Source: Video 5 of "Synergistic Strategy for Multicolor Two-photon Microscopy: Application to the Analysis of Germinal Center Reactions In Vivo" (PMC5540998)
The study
The authors combine two synchronised femtosecond lasers (850 and 1230 nm), many fluorophores and a spectral unmixing algorithm (SIMI) to image several cell types together in the popliteal lymph node of living, anaesthetised mice.

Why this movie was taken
It is for tracking naive B cells during a germinal center reaction, about 7 days after NP-CGG immunization. C57Bl/6 recipients carry transferred cells. Unmixed colours: naive B cells (Hoechst, blue), germinal center B1-8 cells (Kusabira Orange, yellow), plasma blasts (Blimp1-GFP, green), CD4+ T cells (CMTPX, red), follicular dendritic cells (Atto680, magenta). Vessels (QD655) are probably grey-white and autofluorescent macrophages probably cyan; the available text does not confirm these two. Left: no tracks. Right: same view with rainbow naive B cell tracks. 3D volume 500 x 500 x 40 µm; scale bar 50 µm. Stacks every 15 or 20 s (the paper gives both); the printed clock, about 1 s per frame, seems uncalibrated.

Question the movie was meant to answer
How do individual naive B cells move in the lymph node during a germinal center reaction?

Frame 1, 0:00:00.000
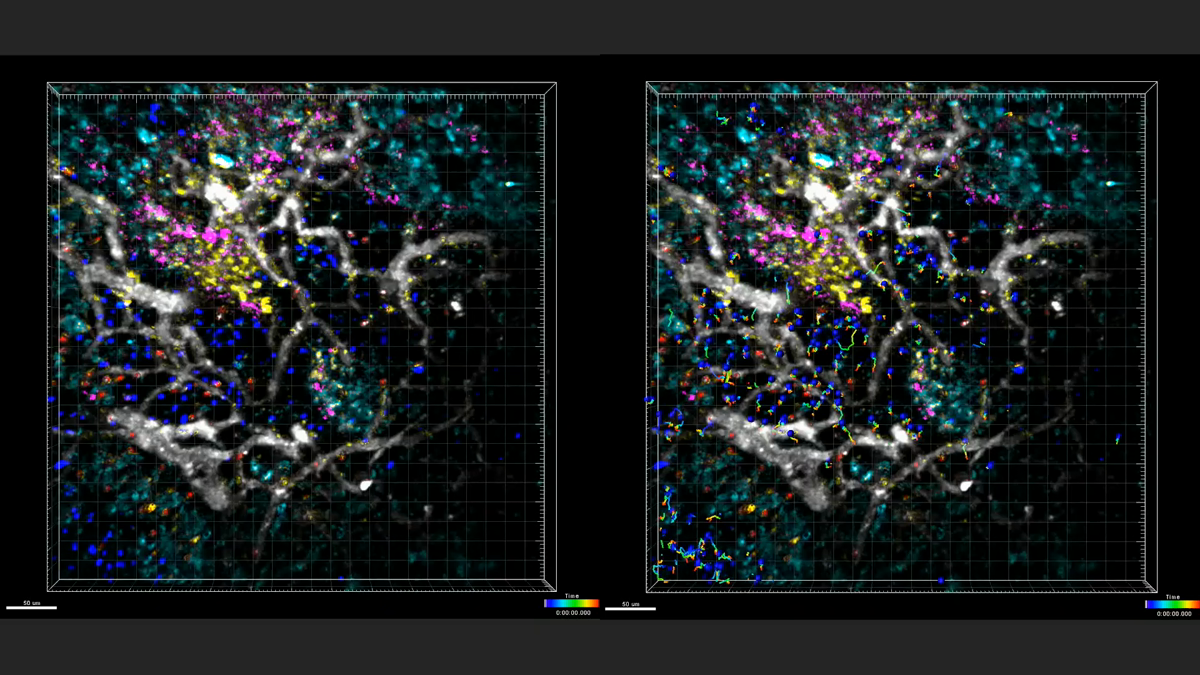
This is a day-7 germinal center reaction in the popliteal lymph node of a living mouse. Antigen-specific B1-8 cells (Kusabira Orange) have gathered into a dense cluster against the follicular dendritic cell network (Atto680), which displays antigen to B cells. The B1-8 cells pack mostly along one side of the network, perhaps reflecting dark and light zone polarity, though no zone marker confirms that.

Hoechst-labelled naive B cells lie mainly outside this cluster, scattered between branching vessels, with a separate group near the edge of the volume. This fits other work in which naive B cells fill the mantle and follicle around a germinal center, entering through high endothelial venules and crawling over stroma under CXCL13–CXCR5 guidance. Sparse CD4+ T cells mingle with them, so this area may lie near the T–B border. Probable macrophages occupy the periphery, and Blimp1-GFP plasmablasts are not obvious. Dark gaps are not empty, since most host cells are unlabelled.

The experiment asks how individual naive B cells move through this structure. A single frame cannot show motion, but the precomputed tracks are mostly short and bent, suggesting wandering rather than shared travel toward the germinal center; the following frames must test this.

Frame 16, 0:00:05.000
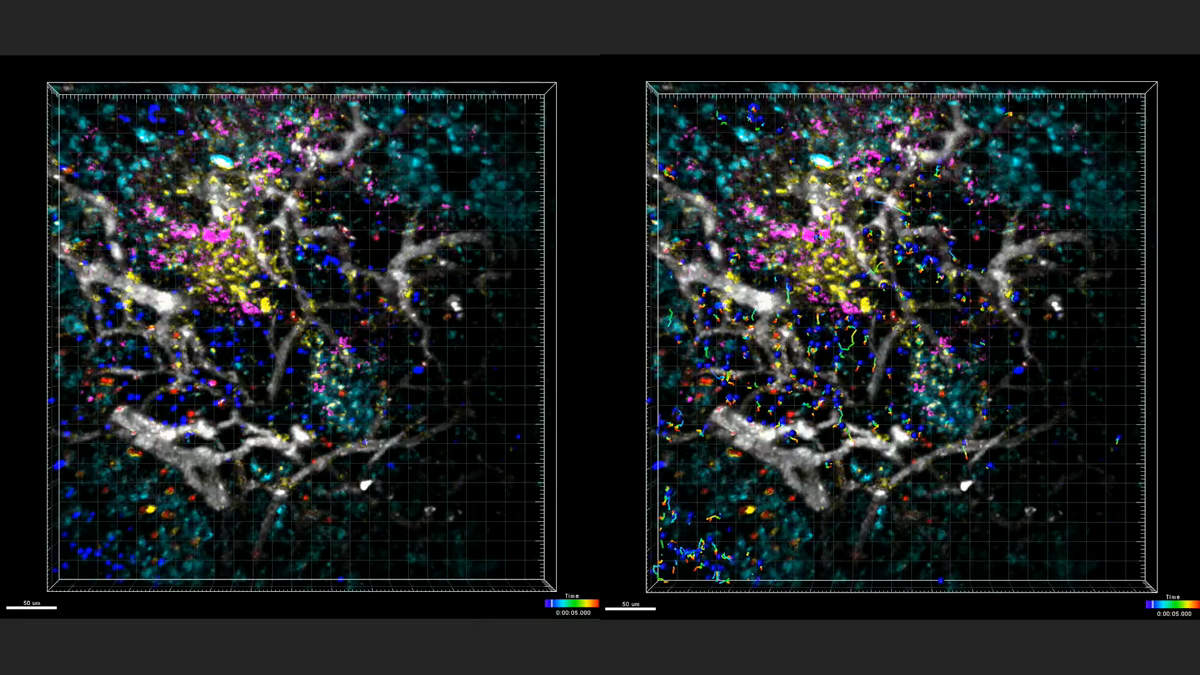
Most naive B cells stay almost where they are. Between the vessels below the germinal center, Hoechst-labelled cells shift by a median of about 1.7 µm, roughly a quarter of a cell width, and only about one in twenty moves more than 5 µm. None visibly invades the B1-8 cluster. If each clock second is one stack, about 75–100 s have passed. Naive follicular B cells elsewhere average nearly 8 µm/min (PMC9627044), so these cells are either jiggling within local contacts, turning back on themselves, or slowed by the imaging conditions. The separate group near the volume's edge moves further, with a median near 4 µm.

A CD4+ T cell travels about 24 µm along the vessel just outside the cluster, some 14–19 µm/min. The tissue can therefore support fast migration, and the B cells' slowness is not a general arrest.

The Atto680-labelled network and the B1-8 cluster hold their place, which does not rule out motion within. Vessel segments above and below the cluster dim or narrow together, more likely from slight depth drift than constriction, so a naive B cell that appears or vanishes may simply have crossed the volume's edge.

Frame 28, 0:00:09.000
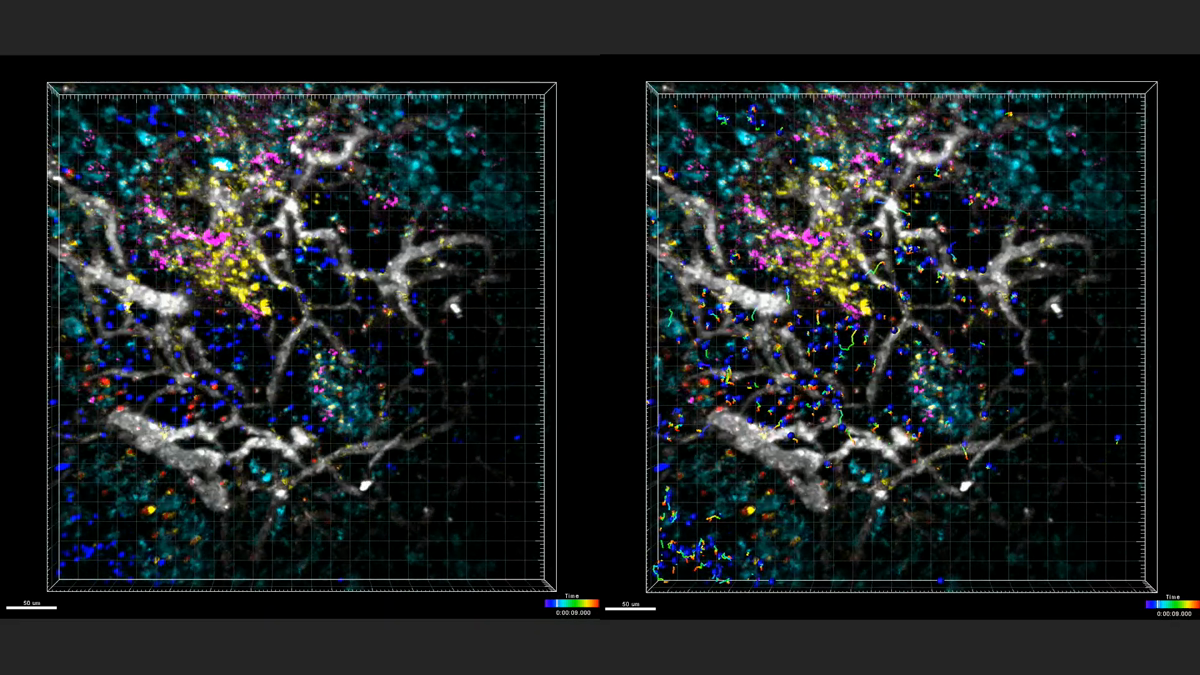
The naive B cells below the germinal center remain nearly stationary. Over about four stacks (60–80 s if each clock second is one stack), Hoechst-labelled cells there shift by a median of only about 1 µm, with no shared heading and no clear entry into the B1-8 cluster. The group near the volume's edge moves several times further, close to 4 µm. The long green path below the cluster does not contradict the local stillness: track colour codes time and the clock is still early, so that excursion is probably yet to come.

The CD4+ T cell that had crawled beside the vessel has stopped, staying within about 3 µm just outside the cluster. It may be reading a local cue or partner, though no contact is resolved. Other CD4+ T cell signal increases beside the naive B cells, just above the large lower vessel. This fits a T–B border, but cells may have come into view rather than gathered.

The Atto680 network looks sparser, and fine vessels beside the cluster become more continuous. Such simultaneous changes point to a depth shift, strengthening the earlier drift reading. Dendritic cell retraction or vessel dilation within a minute or so is unlikely.

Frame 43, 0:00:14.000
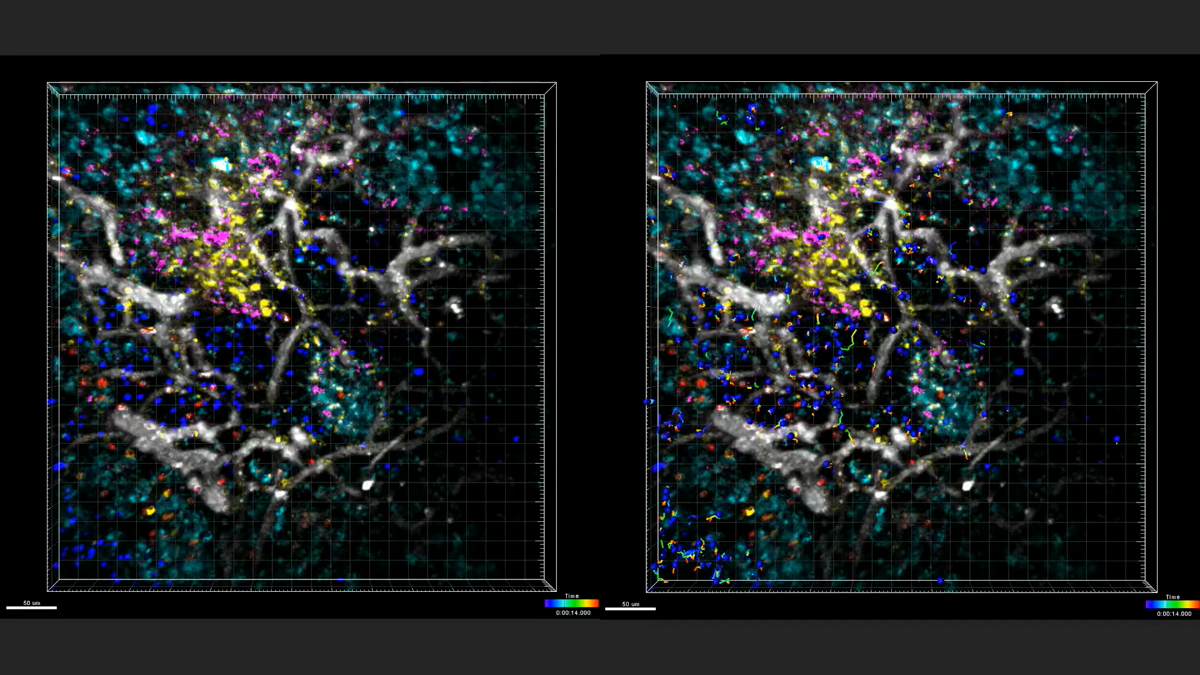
The naive B cells continue their small, unaligned movements. Over roughly five more stacks (75–100 s if each clock second is one stack), the Hoechst-labelled cells between the germinal center and the large lower vessel shift by a median of about 1.3 µm, well under a cell width. The group near the volume's edge again covers about 4 µm and also stays scattered. None clearly enters the B1-8 cluster. This weakens the idea of a strong common chemotactic pull, and the two groups' different mobility suggests that local surroundings or cell state matter.

The same CD4+ T cell that had stopped outside the cluster stays parked for most of the interval, then inches about 6 µm toward the cluster's lower tip. It remains some 20–30 µm from the nearest bright B1-8 cells, so this is waiting beside the cluster rather than demonstrated help to B1-8 cells.

The T cell signal above the large vessel has fallen again, so the earlier increase was probably cells passing through view, not recruitment. The Atto680 network looks slightly fuller while nearby vessel segments fade, a reversal that supports depth drift over remodelling.

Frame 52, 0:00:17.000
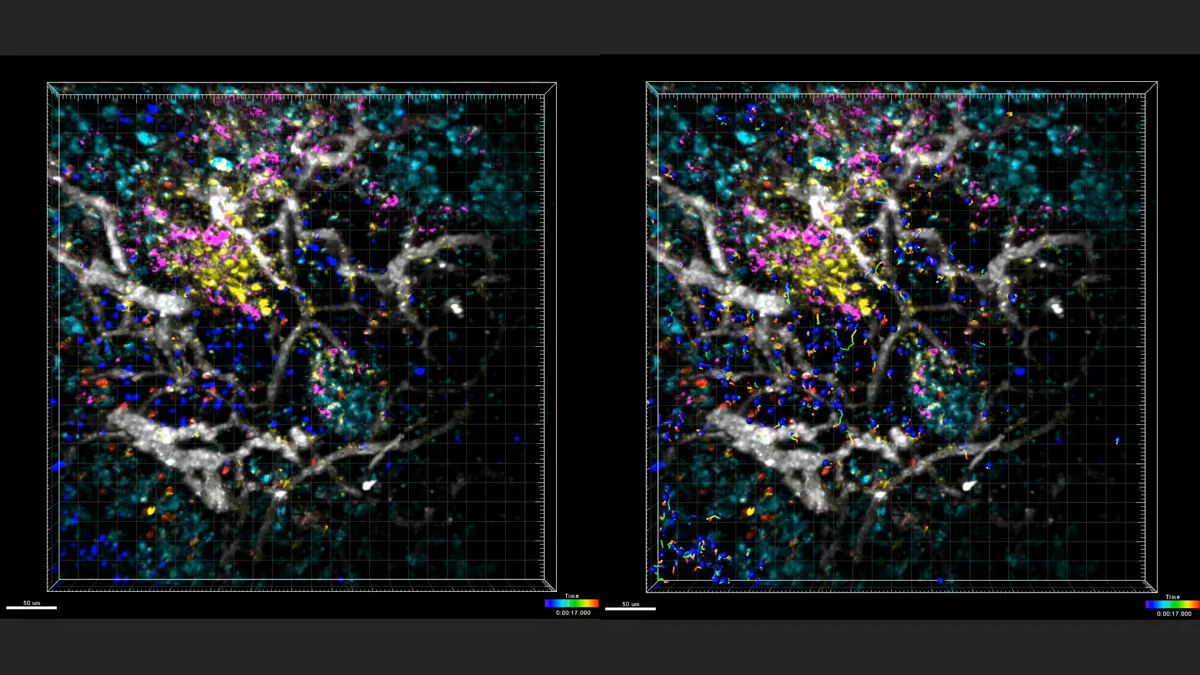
The naive B cells keep making small, unaligned moves, and some have accumulated enough displacement to leave their starting points. Early-coloured track segments lie uncovered to the right of the germinal center and beside the macrophage-rich patch below it. They are only about a cell width or two long and represent movement since the start, roughly 4–6 min if each clock second is one stack. Within these three stacks alone, cells below the cluster shift by a median of just over 1 µm.

One Hoechst-labelled cell overlies the Atto680 network throughout and is tracked there as a naive B cell. Elsewhere, naive B cells do pass through germinal center light zones, so this could be a visitor, but in a 40 µm projection it may lie above or below. "No clear entry" therefore should not be read as exclusion.

The Atto680 signal broadens, with new patches beyond the upper vessels, while the vessel bordering the B1-8 cluster is bright and a neighbouring branch fades. Different planes are probably coming into view; dendritic cells would not extend their network this fast.

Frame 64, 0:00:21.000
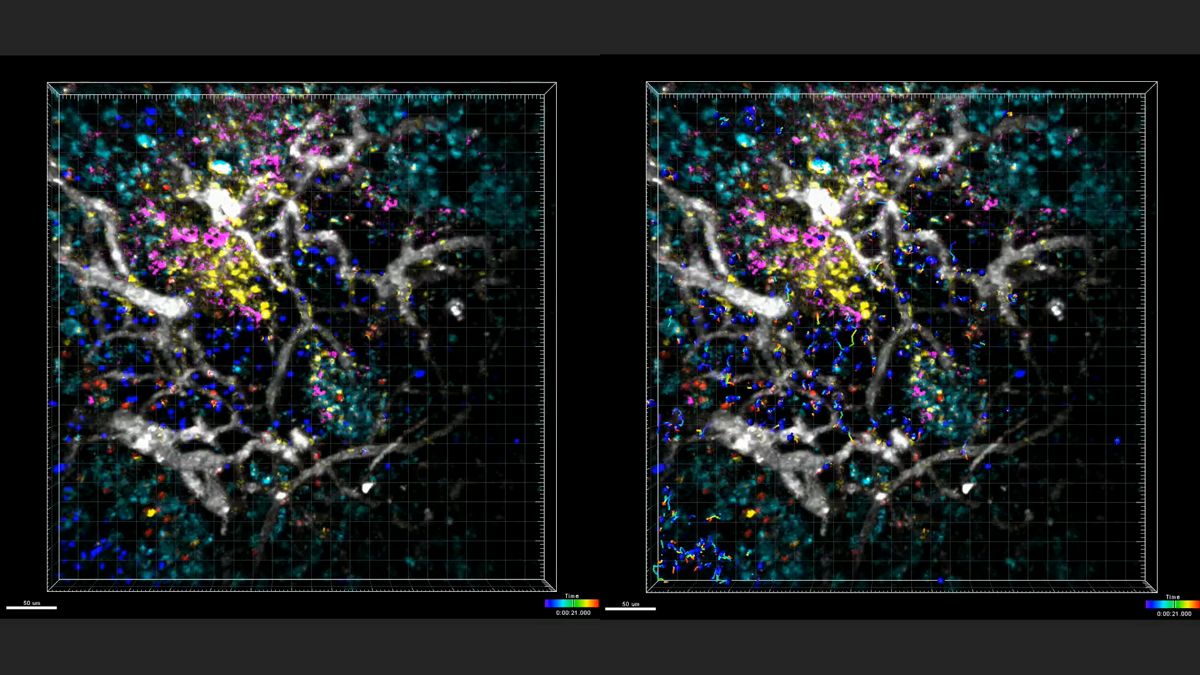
One naive B cell below the germinal center begins to leave the otherwise still crowd, moving about 7 µm onto the long path whose excursion had been expected later. Most Hoechst-labelled cells around it shift by a median of only 1.4 µm over these four stacks. In the group near the volume's edge, cell numbers hold steady while bent, crossing track segments become exposed, so the cells have moved locally rather than left.

The CD4+ T cell that had waited outside the cluster now sets off, crawling about 19 µm past its lower tip toward the naive B cells. If each clock second is one stack, that is 14–19 µm/min, so it has switched from pausing back to fast migration.

The Hoechst-labelled cell over the Atto680 network stays nearly still. It may be a naive B cell paused among follicular dendritic processes, though a dying or engulfed labelled cell could look the same, and overlap in depth remains possible.

In the last stack, vessels and naive B cells jump together by nearly 3 µm and the vessels bordering the cluster brighten. A shift that carries every structure at once is tissue movement, not vessel dilation. The B1-8 cluster keeps its extent.

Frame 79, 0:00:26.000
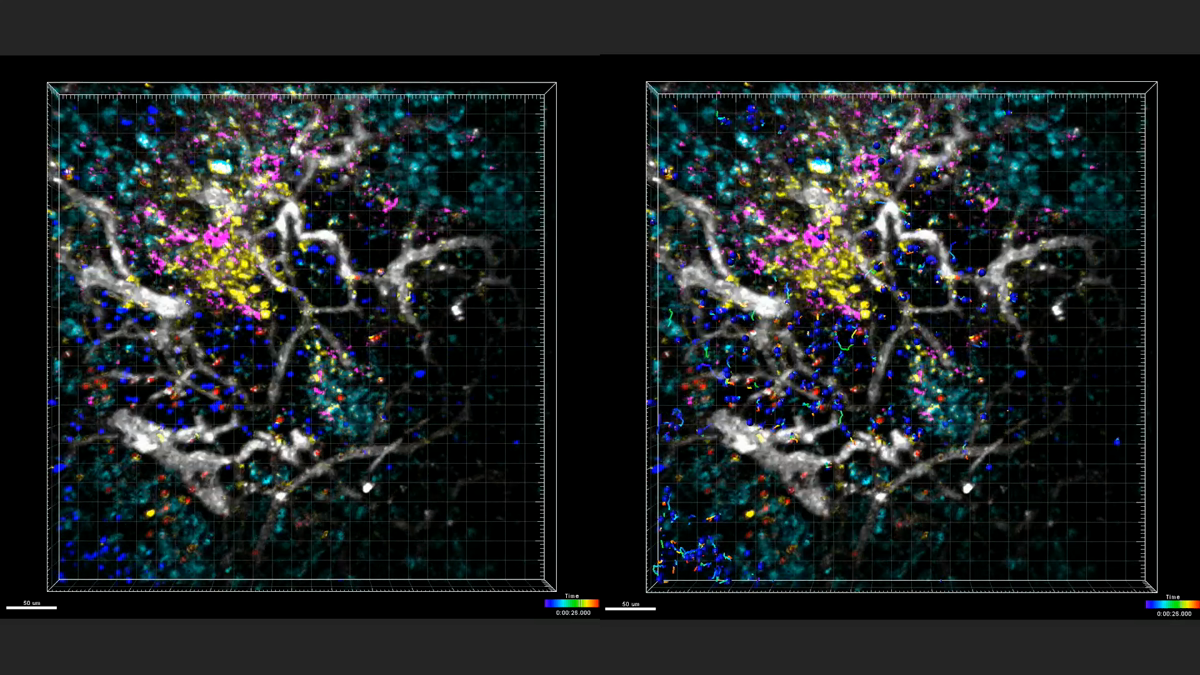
One naive B cell keeps travelling while most stay put. It advances about 9 µm along the long path below the germinal center over about five stacks (75–100 s if each clock second is one stack), whereas its Hoechst-labelled neighbours shift by a median of 1.3 µm. This shows that the follicle permits longer runs and that slow movement is a property of most cells, not of the space. The edge group changes little in number and its cells now move under 2 µm.

The CD4+ T cell crawls another 10 µm and then halts just below the cluster's lower tip, close to Atto680-labelled strands and near the travelling B cell. It may be pausing on a partner cell or on stroma, but contact is not resolved.

The naive B cell tracked over the Atto680 network is still there. Dark gaps in the surrounding network suggest that cells, labelled or not, nest among follicular dendritic processes, although depth overlap is not excluded.

The vessel bordering the B1-8 cluster fades while the loop beside it brightens and a fine cross-branch emerges. Tissue drift through depth is likelier than rerouted blood flow, since slowed flow would not quickly clear the QD655 tracer from a vessel.

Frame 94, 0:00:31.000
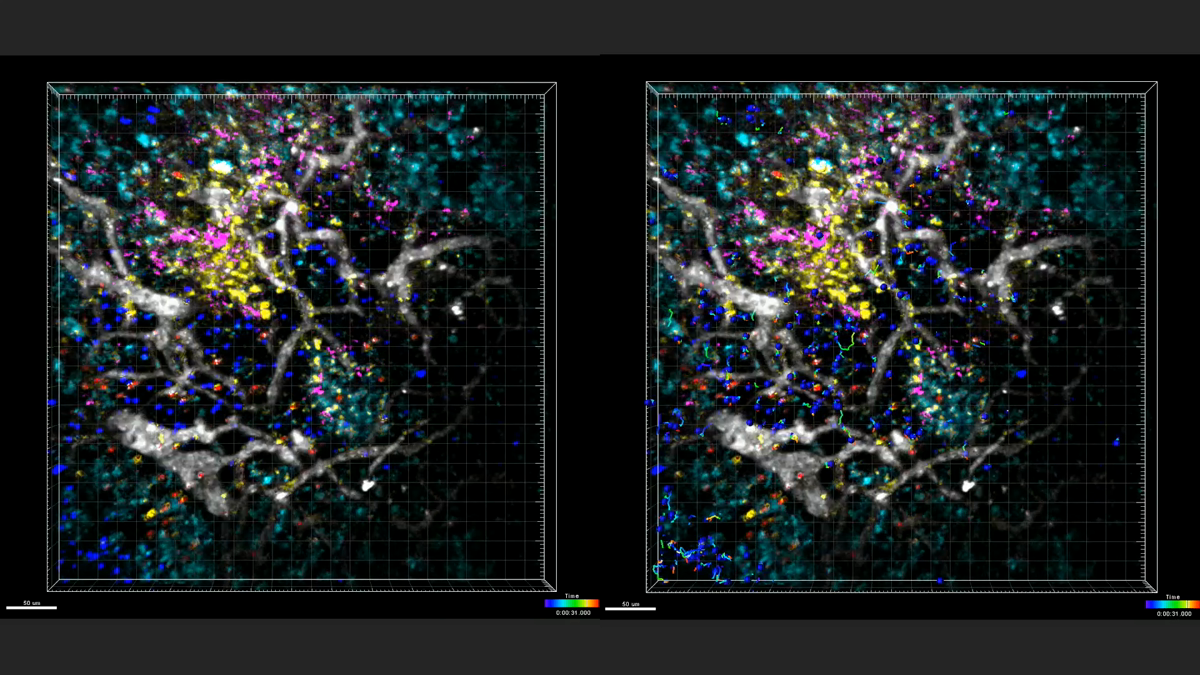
The travelling naive B cell finishes its run beside a CD4+ T cell. It advances about 12 µm more over five stacks and ends within about 9 µm of the T cell, one to two cell widths. Since leaving its place it has gained about 23 µm along a roughly 35 µm path. If each clock second is one stack, that is about 7–10 µm/min along the path, close to the nearly 8 µm/min reported for naive follicular B cells (PMC9627044). Approach could be chance or guided; one encounter cannot tell.

The T cell stays within about 4 µm below the cluster's lower tip for most of the interval. The surrounding Hoechst-labelled cells again shift by a median of only 1.5 µm, and the edge group, now moving about 2 µm, shows bent, crossing path segments. No naive B cell clearly enters the B1-8 cluster, which stays anchored beside the Atto680 network. B1-8 signal also persists along the macrophage-rich patch; these may be cells outside the main cluster, but macrophage autofluorescence could contribute.

The vessel bordering the cluster brightens into a continuous segment, then fades again as the neighbouring loop dims. This reversal favours back-and-forth depth movement over lasting change in perfusion.

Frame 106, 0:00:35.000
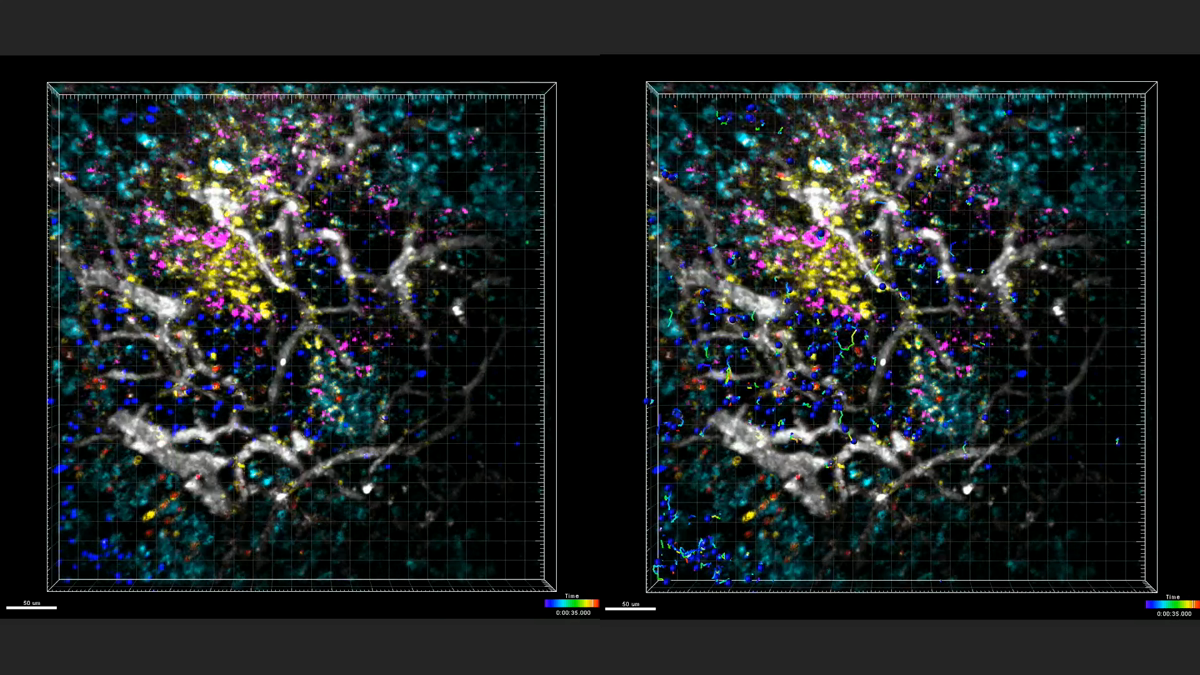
The CD4+ T cell leaves its pause below the B1-8 cluster and moves deeper among the naive B cells, covering about 16 µm over four stacks (60–80 s if each clock second is one stack). It first passes about one cell width from the naive B cell that had just finished its run, and that B cell now stays put. A brief touch is possible, but any contact was short and produced no lasting pair. Other Hoechst-labelled cells below the germinal center shift by a median of about 1.3 µm, still without a shared heading.

The naive B cell tracked over the brightest Atto680 patch remains within it, beside dark gaps in the signal. Such persistence favours a real cell held among follicular dendritic processes over fleeting overlap, though the projection cannot prove entry.

The vessel bordering the cluster stays bright while the neighbouring loop fades abruptly in the last stack. Such opposite changes in adjacent vessels favour a depth shift over altered perfusion. A compact bright spot also appears on the vessel below the cluster, perhaps a tracer-laden cell or aggregate, but one appearance cannot distinguish these.

